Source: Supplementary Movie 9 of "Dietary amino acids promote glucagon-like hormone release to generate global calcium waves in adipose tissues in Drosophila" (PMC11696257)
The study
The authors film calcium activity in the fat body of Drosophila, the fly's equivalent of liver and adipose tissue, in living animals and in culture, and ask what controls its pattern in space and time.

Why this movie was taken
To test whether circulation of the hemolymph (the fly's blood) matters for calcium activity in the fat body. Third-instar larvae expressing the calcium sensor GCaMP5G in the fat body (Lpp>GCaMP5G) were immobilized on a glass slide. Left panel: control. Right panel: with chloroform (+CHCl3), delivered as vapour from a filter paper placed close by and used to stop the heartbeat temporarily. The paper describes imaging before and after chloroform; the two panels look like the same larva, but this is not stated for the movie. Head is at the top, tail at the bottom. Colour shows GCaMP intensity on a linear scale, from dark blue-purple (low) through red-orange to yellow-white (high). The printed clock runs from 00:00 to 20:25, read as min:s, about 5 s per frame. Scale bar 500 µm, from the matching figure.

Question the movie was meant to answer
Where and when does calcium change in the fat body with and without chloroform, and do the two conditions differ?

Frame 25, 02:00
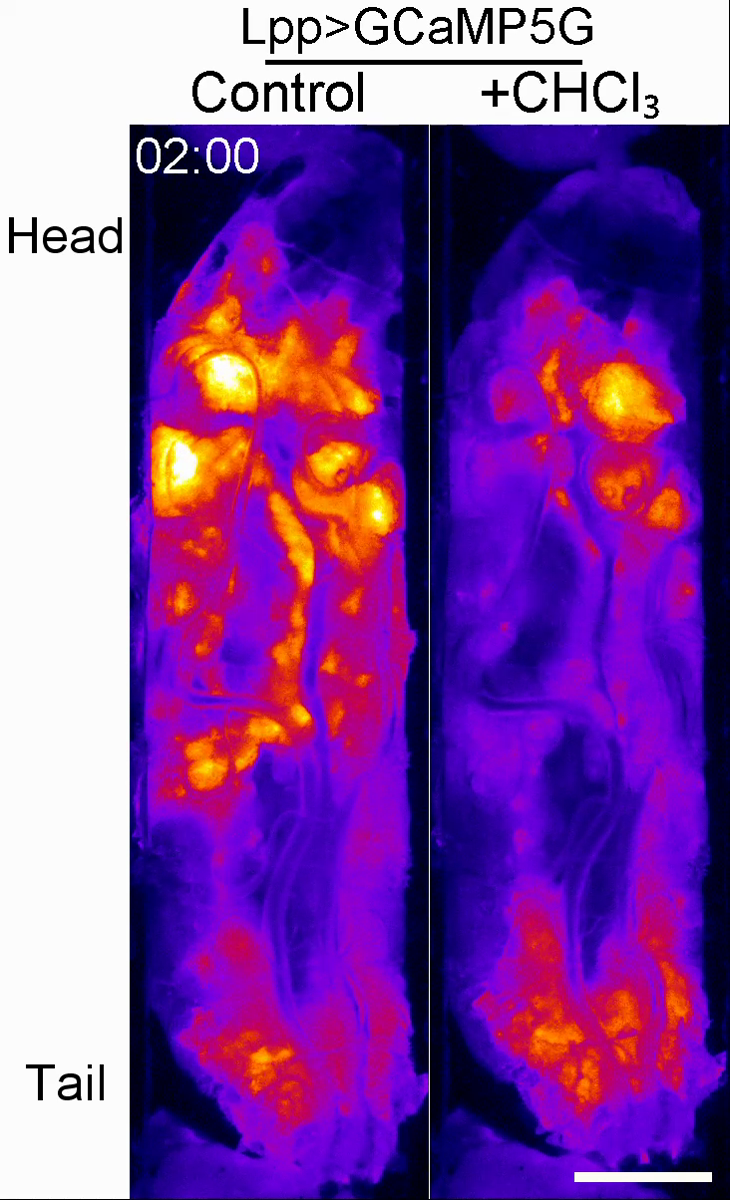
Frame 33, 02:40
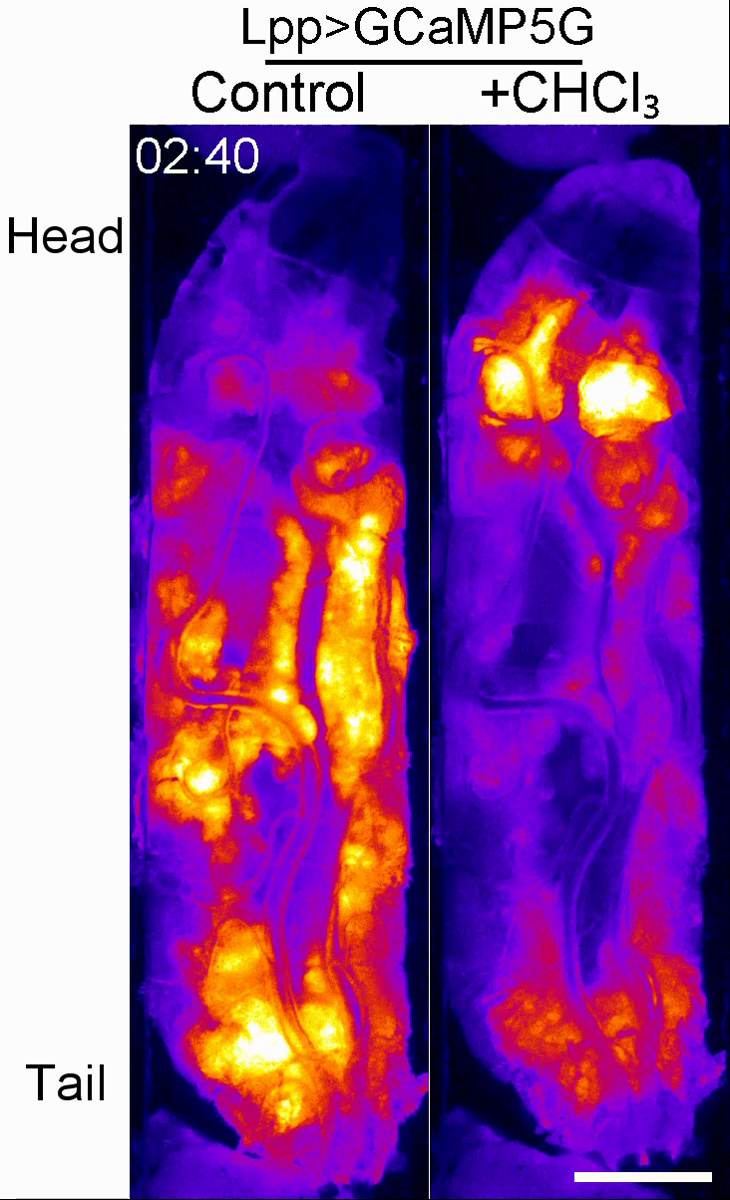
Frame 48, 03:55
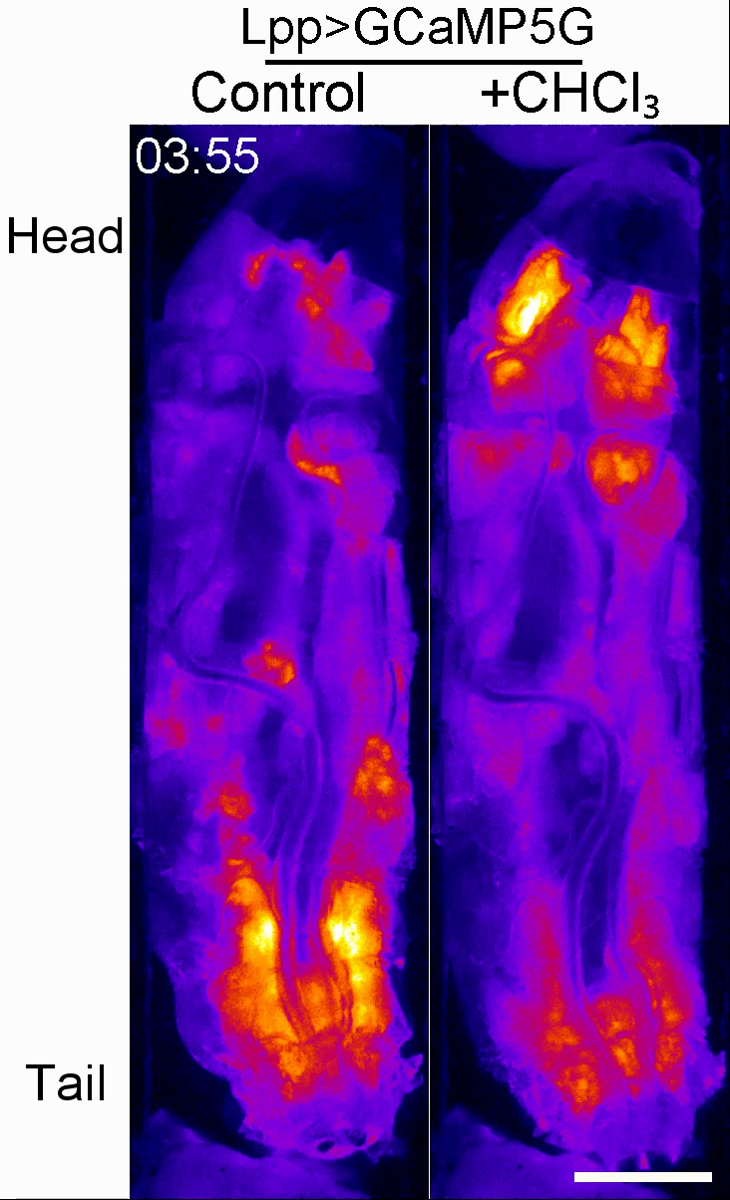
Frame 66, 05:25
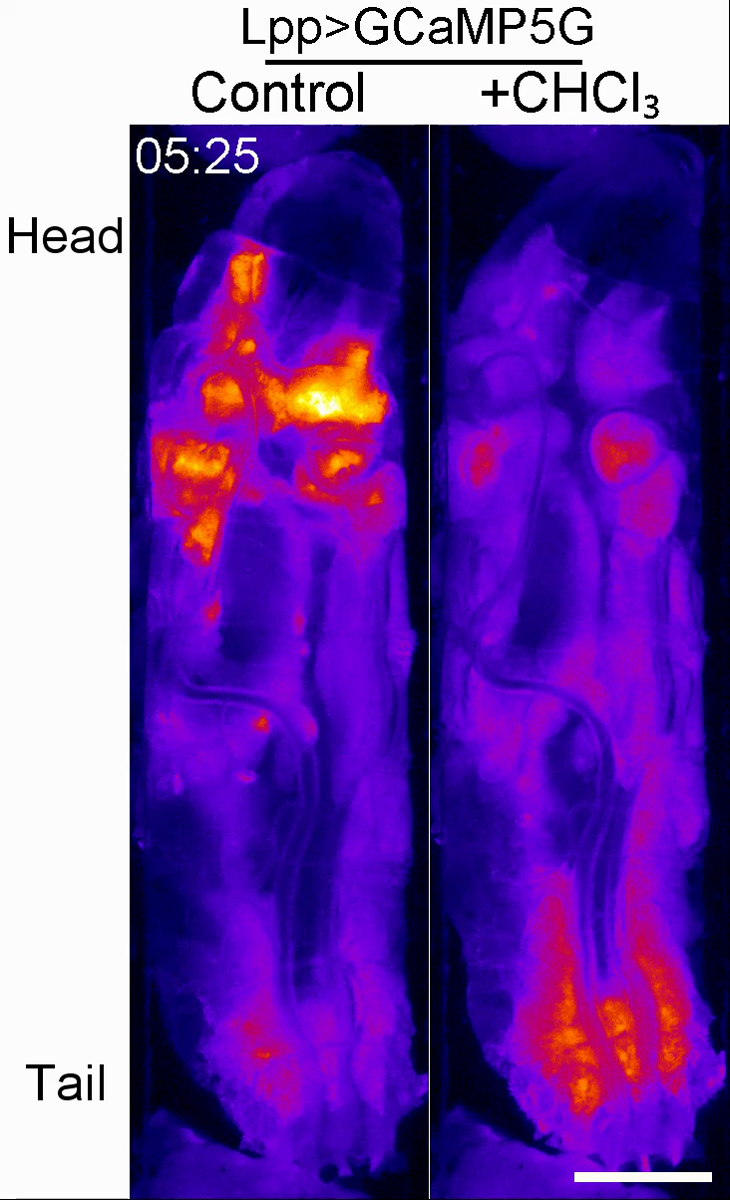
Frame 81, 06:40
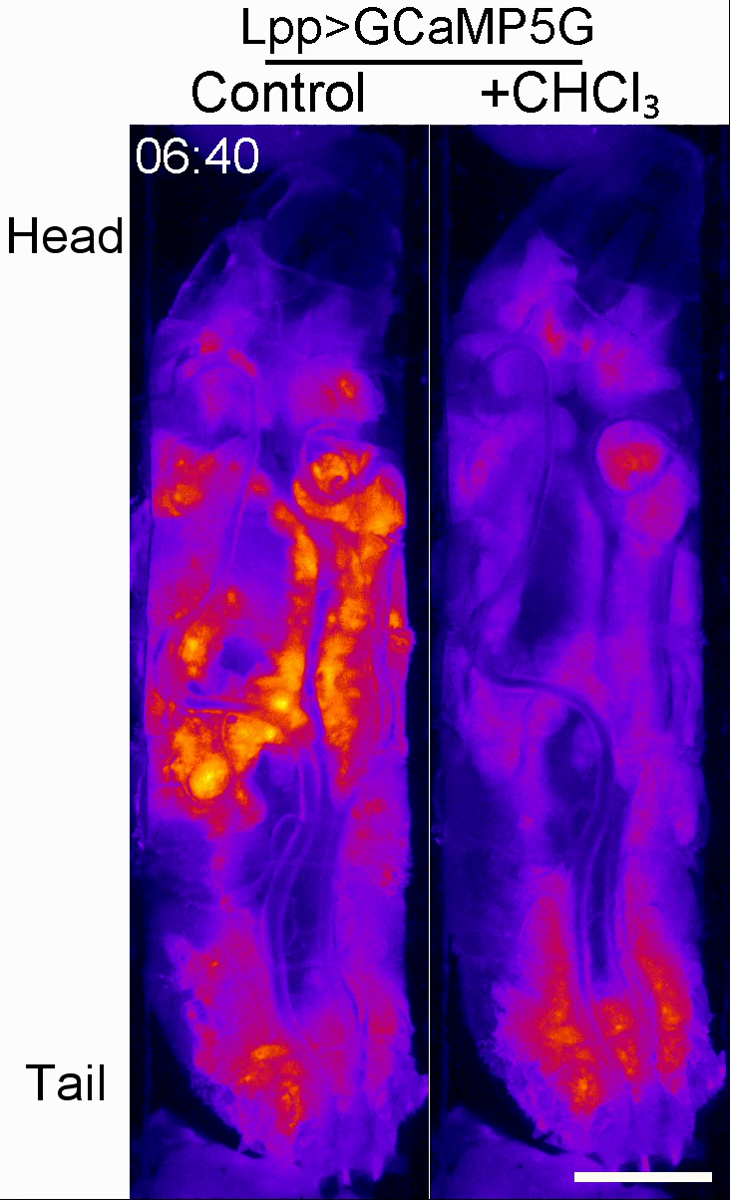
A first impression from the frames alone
The same body side leads the mid-body advance in all six control episodes. Seen: activity enters the mid-body first on the side opposite the rounded lobe in every episode (around 01:45, 05:50, 09:55, 13:20, 16:20 and 20:10), and the rounded-lobe side follows by about 15-40 s. Tail activity also often begins or dominates first on that leading side (02:20, 07:00, 10:40, 13:50). The notes describe each mismatch separately and say it is not fixed, but only its size varies, not its sign. Under chloroform, the two later anterior events (10:50 and 15:55) also begin on this side, although the first does not. Inference: a stable left-right difference sets the phase, either in excitability, lobe connections or exposure to the trigger. Unequal pressure or tilt of the mounted larva could also impose it.

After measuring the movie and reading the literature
One side leads mid-body calcium waves, one larva
In one larva, six of six head-to-tail calcium waves in the fat reached one side of the anterior mid-body first, by roughly 5 to 40 seconds, but the lead shrank over the recording, was mixed or reversed elsewhere in the body, and two of three other larvae had no fixed leading side.

The tests that would settle the cause, remounting the larva or measuring flow on both sides, cannot be run on these movies. What follows separates what is seen from what is guessed.

The fat body of a fly larva flashes with calcium in waves running from head to tail, driven, the paper argues, by pulses of the hormone AKH carried in the hemolymph. The first reader noticed that one side of this control larva always gets the wave first.

I recovered brightness from the colour scale and timed the wave on the two sides. In the anterior mid-body the side opposite the rounded lobe was first in six of six waves, with median leads of about 29, 40, 25, 19, 11 and 5 s and no flip over 25 choices of measuring strip. Fixed-threshold and cross-correlation timing agree in the middle of that region. The stated 15-40 s fails in the last two waves, and the lead shrinks steadily with time.

Elsewhere the claim fails. Near the head the sign is mixed. Further back, the fifth wave is led by the other side by about 8 s. Tail leads are small. Under chloroform the anterior lobes as a whole brighten first on the rounded-lobe side or nearly together; only a small spot is early on the other side in the two later events.

Other larvae give little support. Of three measured the same way, one control kept a constant sign (two of two waves, +14 and +7 s), while Movie 1, with a strikingly similar mount, gave +5, -9 and +8 s, and an Inx2-knockdown larva gave -14 then +27 s.

I favour, at about 50%, an oblique and uneven arrival of the circulating hormone in a rolled, compressed larva. In most waves a shift of 300-500 µm along the body cancels the lag, and the larva looks rolled. Against this, the second wave needs a larger shift, the link with wave speed is not significant, and time order predicts the lag better. Chance persistence, at about 25%, and a real side difference, at about 14%, remain open.

The paper does not report it. Its kymographs average across body width, its model moves AKH along the axis only, and the mounting figure does not state which side faces up. The nearest paper opened is the source itself; five searches found no earlier report. What is left is modest: wavefronts can be oblique by hundreds of micrometres in a single larva, but a stable leading side is not established.

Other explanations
1. Stable biological side difference in excitability or lobe connections. For: sign kept for 20 min in 6 of 6 waves; Luc-i 2 of 2. Against: lag falls from 40 to 5 s; reversed further back in e5; two of three other larvae change sign; true left and right unknown. About 14%.

2. Chance persistence and leftover activity. For: six serially dependent waves, band picked after looking; e5 R is early further back because e4 activity lingered there; Movie 1 and Inx2-i change sign. Against: no flip over 25 strip placements. About 25%.

3. Uneven pressure from the coverslip. For: larva held in a slit under glass. Against: not measured; a special case of the best explanation. About 7%.

4. Artefact of display, motion or ROI. For: body jumps at frames 40, 107, 159, 167, 186, 217. Against: half-maximum, fixed threshold and cross-correlation agree in rows 100-130. About 4%.

5. Side of onset in the head sets the leader. Against: e1 and e2 start on the right or middle of the head but mid-body L leads; e5 starts on the left of the head but has a small lead. Mostly excluded.

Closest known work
PMC11696257 (source, opened by keyword; nearest): same movie; reports head-to-tail waves needing AKH and heartbeat, and variance along the wavefront. Left as new: side-to-side arrival times and their instability.
PMC11213180 (its preprint, opened by keyword): speed from lines parallel to the wavefront and variance along it; no side lead in the passages returned.
PMC3319558 (abstract opening only): left-right renal tubule asymmetry in Drosophila; different organ, no calcium timing in the part seen.
PMC10036482 (abstract opening only): locally differing hemolymph flow in grasshopper wings; different animal and tissue.
Five searches found no report of a side-to-side lag in fat-body calcium waves.

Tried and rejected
Left-right brightness difference: a picture only, amplitudes differ. Peak times where the wave is cut off (e6) and tail windows: discarded. Fixed tilt as the sole cause: e2 needs about twice the shift. Head onset as predictor: fails. Speed as predictor of lag: not significant, and confounded with episode order. Bead flow by side in Movie 10: one clear long track only. Movie 1 and Movie 9 being the same larva: alike, not proved. My first draft counted Luc-i as no repeat and swapped its two waves; a check corrects this to two of two waves with image-left first.

